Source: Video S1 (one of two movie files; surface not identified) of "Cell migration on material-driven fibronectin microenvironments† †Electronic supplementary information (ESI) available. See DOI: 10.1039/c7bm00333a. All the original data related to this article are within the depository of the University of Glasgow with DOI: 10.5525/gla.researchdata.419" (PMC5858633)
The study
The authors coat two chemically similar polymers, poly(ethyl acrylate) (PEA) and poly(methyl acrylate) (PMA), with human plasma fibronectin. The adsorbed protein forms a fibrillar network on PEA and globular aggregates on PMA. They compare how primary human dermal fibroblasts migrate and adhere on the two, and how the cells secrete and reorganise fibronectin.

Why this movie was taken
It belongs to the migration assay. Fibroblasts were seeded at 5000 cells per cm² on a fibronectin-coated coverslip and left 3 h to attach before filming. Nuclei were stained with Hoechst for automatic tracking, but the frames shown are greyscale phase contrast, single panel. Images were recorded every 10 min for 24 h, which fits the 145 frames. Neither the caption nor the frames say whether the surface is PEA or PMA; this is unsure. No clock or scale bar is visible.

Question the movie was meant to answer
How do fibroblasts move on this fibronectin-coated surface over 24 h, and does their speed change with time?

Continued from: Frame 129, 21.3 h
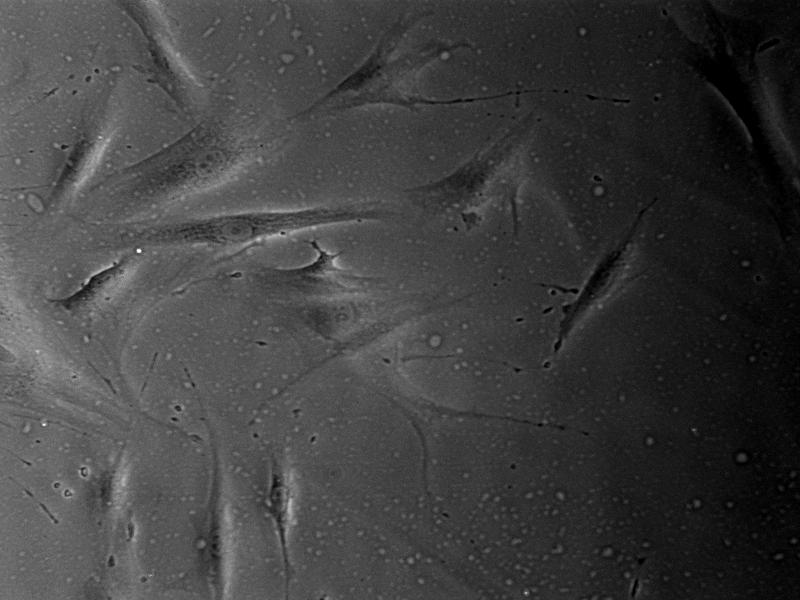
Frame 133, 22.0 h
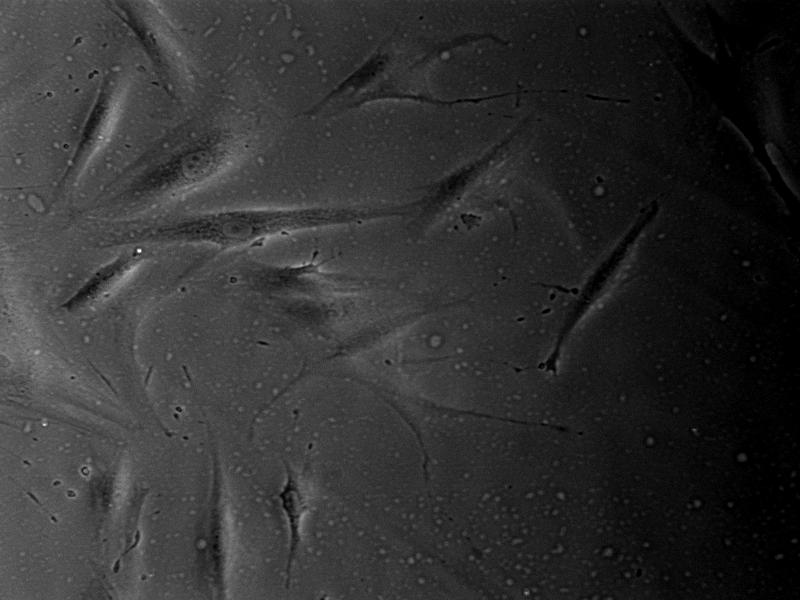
Elongation and gathering into single axes dominate, with one clear run. The spindle beside the fan moves its thick body more than a nucleus length along its axis, mostly between 21.5 and 21.8 h, narrowing behind while the trailing end nearly holds. The brush-like front of the entering fibroblast thins back to a dark tip after touching the fan. The fan's own nucleus slides about half its length along the fan's axis, not straight away from the contact, so only the entering cell clearly withdraws. Its retreat would fit contact inhibition of locomotion, but one encounter cannot establish it.

The lobe between the oval and central cells sinks, its sharp arc softening and fine threads remaining, probably retraction fibres. The fibroblast at the oval cell's far tip narrows away from a clump it leaves behind.

The isolated fibroblast loses one prong of its side process by about 21.8 h while the other lengthens; its tail thins and appears interrupted, yet the tip holds, so competition simplifies without freeing the rear. The compact rod smooths, keeping its end at the bright speck.

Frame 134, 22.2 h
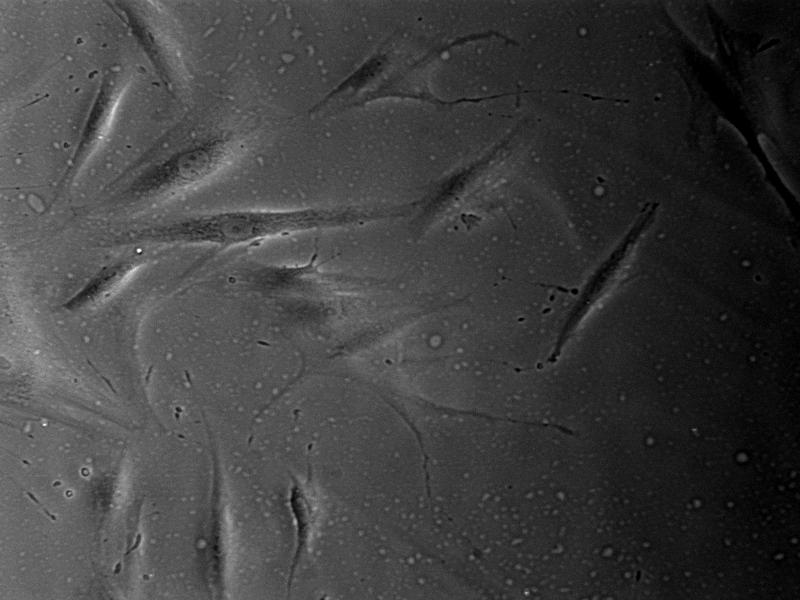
The fibroblasts keep gathering toward their long axes over these ten minutes, with release at tips and little net travel. The spindle lying among scattered dark debris shows this best: its body bulk fills what was a thin neck, while the forked, foot-like tip pulls in slightly and leaves a dark dot behind. Probably the end adhesions partly gave way and cytoplasm flowed or was squeezed toward that pole. A fine side process on its opposite flank persists without growing, so it does not announce a change of direction.

The small cell drops its spiky side points and smooths into a curved spindle, its body shifting less than a nucleus length while the lower process holds.

The isolated fibroblast's tail remains a beaded thread, thick near the body and faint toward its tip; the tip still holds as the surviving side process lengthens slightly, but how much tension so thin a link carries is unclear. The large fibroblast at the dim edge seems to gather into a darker band, though the low light makes this uncertain.

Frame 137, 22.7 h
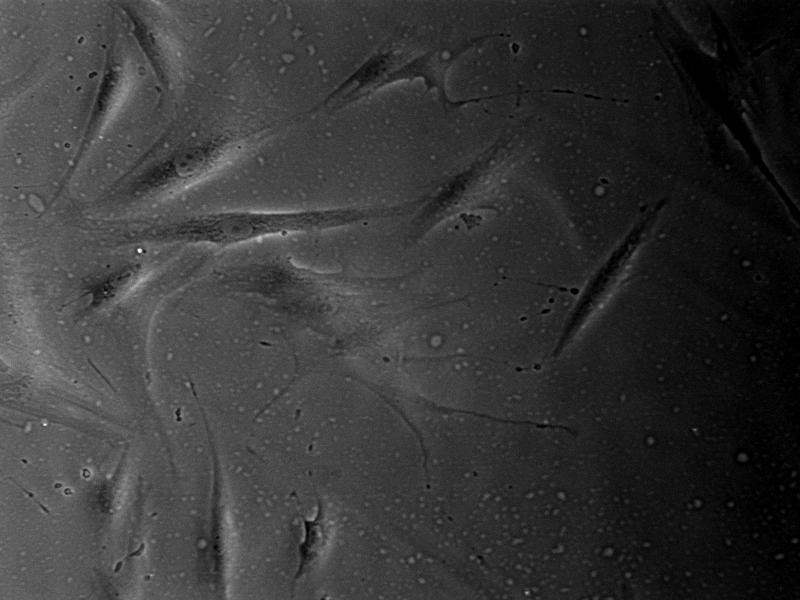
Protrusions break and reshape, and two fibroblasts travel. The small cell quickly turns ragged again, growing upper arms with tight inward-curved edges, but its body moves more than a nucleus length toward its lower process, over half of that in the first ten minutes. The arms probably mark a rear letting go in steps. The spindle beside the fan also continues, roughly a nucleus length toward the entering fibroblast, while its trailing tip stays anchored.

The isolated fibroblast stays put and loses its surviving side process within ten minutes. By 22.3 h the process is a broken thread ending in a dark clump, and later its base gathers into a scalloped foot. A loaded tip probably gave way, leaving cell material stuck behind. The beaded tail still holds, so losing its rival has not freed the rear.

Below, another spindle extends a thin process to a dark fixed particle by 22.5 h. The compact rod splits and blunts its tip away from the bright speck, probably as tension acts between remaining anchors. The central cell's spiky margin becomes a smooth, bright edge, suggesting withdrawal.

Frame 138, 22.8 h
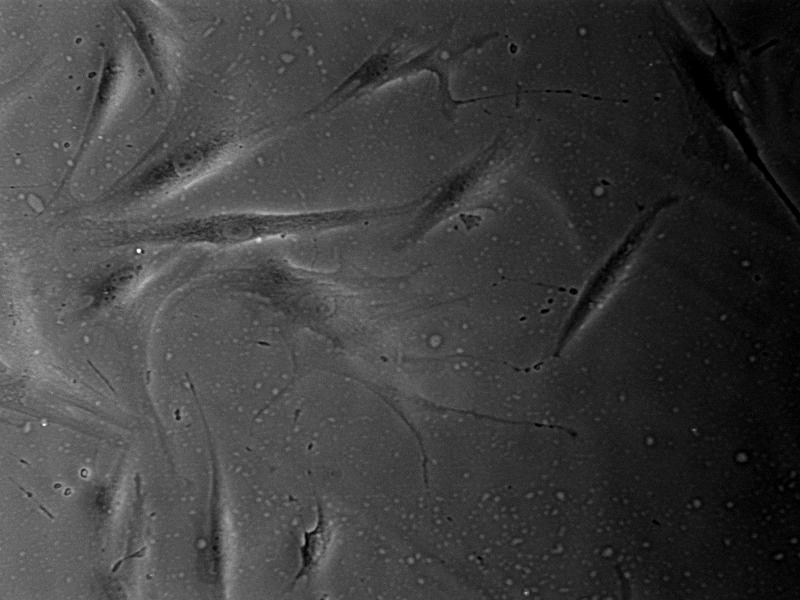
The fibroblasts mainly settle their edges in these ten minutes, with almost no body travel. The isolated fibroblast smooths its scalloped foot: the web between the failed side process and the tail narrows to a thin, curved neck, probably as actomyosin tension draws in membrane between the remaining anchors. The beaded tail still ends where it did, so the rear remains unreleased.

The spindle among the dark debris gives the clearest gain. Its blunt upper tip grows into a paler, bent extension while the opposite end, whose forked foot it recently pulled in, holds. It therefore lengthens by protrusion rather than crawling.

The small cell loses one of its two upper arms, leaving dots, another quick reversal. The compact rod's dark, split tip fades to a faint, rounded outline, probably flattening or withdrawing. The central cell's bright margin thins and its nucleus shows more clearly, suggesting that it has flattened again and that the withdrawal I inferred there was brief.

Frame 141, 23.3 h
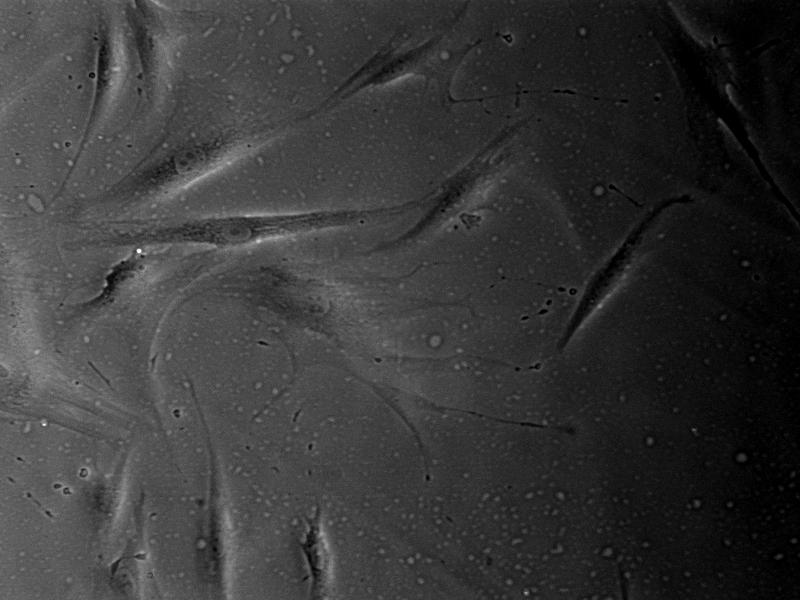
Contraction and lengthening act on opposite sides of the same fibroblasts, and only one cell clearly travels. The spindle beside the fan slides most of a nucleus length farther, past the tip of the entering fibroblast, while its drawn-out tail still ends near its old anchor; protrusion and rear hold again stretch the same cell.

The compact rod beside the oval cell shows how abruptly an edge can withdraw. It first extends a thin lower end, then between 23.2 and 23.3 h its outer margin becomes thick, dark and scalloped. Its upper end stays near the bright speck, so actomyosin probably pulled in the side between surviving end adhesions.

The isolated fibroblast regrows its side process to the dark clump by about 23.0 h, thickens into a hook there, then pulls back by 23.3 h, leaving the clump. Another thin process extends at a different angle while the tail tip holds.

The fibroblast at the oval cell's far tip lengthens at both ends, so this is stretching rather than a run. The small cell briefly sprouts arms, then straightens into a spindle. The spindle among the debris lengthens its upper tip and draws its lower tip in slightly.

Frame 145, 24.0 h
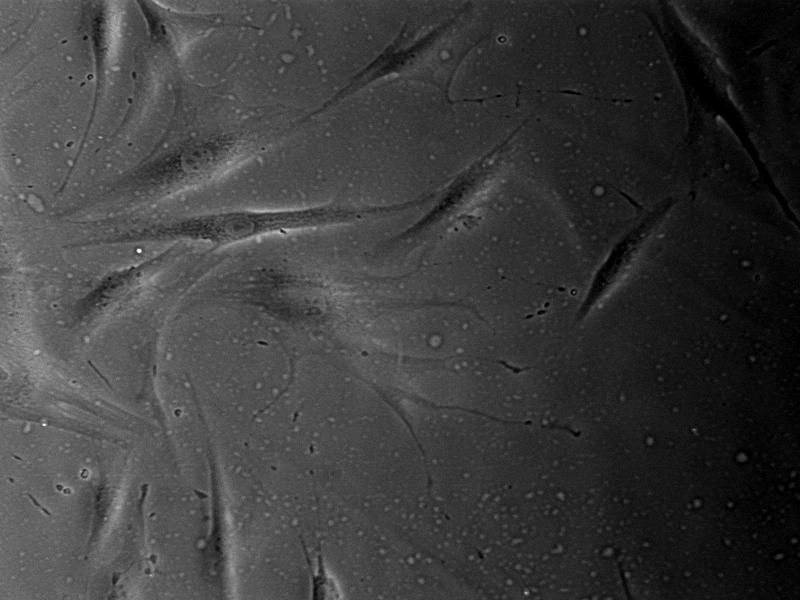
Two fibroblasts run while most others still spread, contract and re-extend in place. The small cell advances more than a nucleus length along its new axis and is leaving the field, drawing two thin processes behind it. The spindle beside the fan slides on toward the opposite edge, its long tail ending near where it did. Both keep a held rear yet keep moving.

The compact rod reverses its abrupt contraction: its scalloped margin smooths through 23.7 h, then the cell flattens and its edge straightens toward the oval cell. That edge now lies clear of the bright speck, so my suggested anchor there has been released or was never an adhesion.

The spindle among the debris shortens from both ends. Its lower tip withdraws gradually; its bent upper foot pulls in by 23.7 h, briefly re-forms and is gone by 24.0 h, probably as adhesions yield to actomyosin tension. Nearby, the large dim-edge fibroblast extends a new arm almost to that tip.

The isolated fibroblast favours its newer side process and its body has moved back in that direction, while its thin, beaded tail still ends where it did. To the end, individual cells alternate runs and pauses.

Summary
The fibroblasts crawl by extending and anchoring protrusions, contracting, and releasing older attachments. In fibroblasts generally, integrins couple fibronectin to actomyosin, but neither is visible here; transient protrusions and irregular, abrupt rear retractions are typical of these cells (PMC10881163). Early on, spreading and edge remodelling dominate; the compact cell flattens by about 1.0 h. By 5.3 h the central cell retracts one side and leaves thin fibres, and the star-shaped cell travels along a newly chosen axis. From 8 to 12 h, several cells swap protrusions and change polarity. The star-shaped cell, by then isolated, runs by about 13 h, pauses near 15.5 h and runs again from about 16.2 to 18 h with its tail tip held; it then stalls, builds side processes, and by 24.0 h its body has shifted partly back. The spindle beside the oval cell loses one long process, then travels about eight nucleus lengths between 13.2 and 24.0 h, past the fan and to the edge of the field, the longest journey seen. The fan moves only about one and a half nucleus lengths and the oval cell about three while both become long spindles. The small cell runs out of the field after 22.0 h.

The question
This movie answers the question partly. It clearly shows stop-and-go crawling that differs between neighbours on one coating: over 24 h, net travel ranges from about one nucleus length (the formerly compact cell) to about eight (the spindle). Speed does change within individual cells. Of seven fibroblasts that can be followed throughout, five cover more ground per hour after 15.5 h than before 8.3 h, one about the same and one less; the group average roughly doubles. This suggests speeding up rather than slowing, but three late runners contribute most of it, the cells are few, and positions were judged from cell bodies or nuclei in phase contrast, without the stained-nucleus tracks or a scale bar. The surface is unidentified, so nothing here separates PEA from PMA.

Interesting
1. Withdrawing cells leave beaded threads and dots (8.3, 18.5, 24.0 h). These are probably retraction-fibre remnants, perhaps migrasomes; in rat kidney cells, fibronectin coating favours migrasomes and α5 integrin is needed for them there (PMC5674152). They might mark paths for later cells. I am fairly sure of the residue, unsure of its identity. Label membrane, tetraspanin-4, α5 integrin and fibronectin.

2. The isolated fibroblast's tail tip holds from about 13 to 24 h. The tail stays joined near the base of the side process, but toward its tip it becomes faint and beaded, so how much tension it carries is unclear. The body's backward shift could reflect elastic recoil or a new front in the side process. I am confident the tip stays, unsure why the body shifts. Cut the tail by laser while imaging actin and paxillin, or inhibit myosin II.

3. The fan and oval cells become elongated and lie nearly parallel at about 18.5 h; the fan then tilts as another fibroblast meets it, and they diverge somewhat by 24.0 h. Contact guidance or cell-remodelled fibronectin could align them. I am fairly sure of the elongation, unsure whether the alignment exceeds chance. Measure orientation across many fields with labelled fibronectin, with and without fibronectin knockdown.

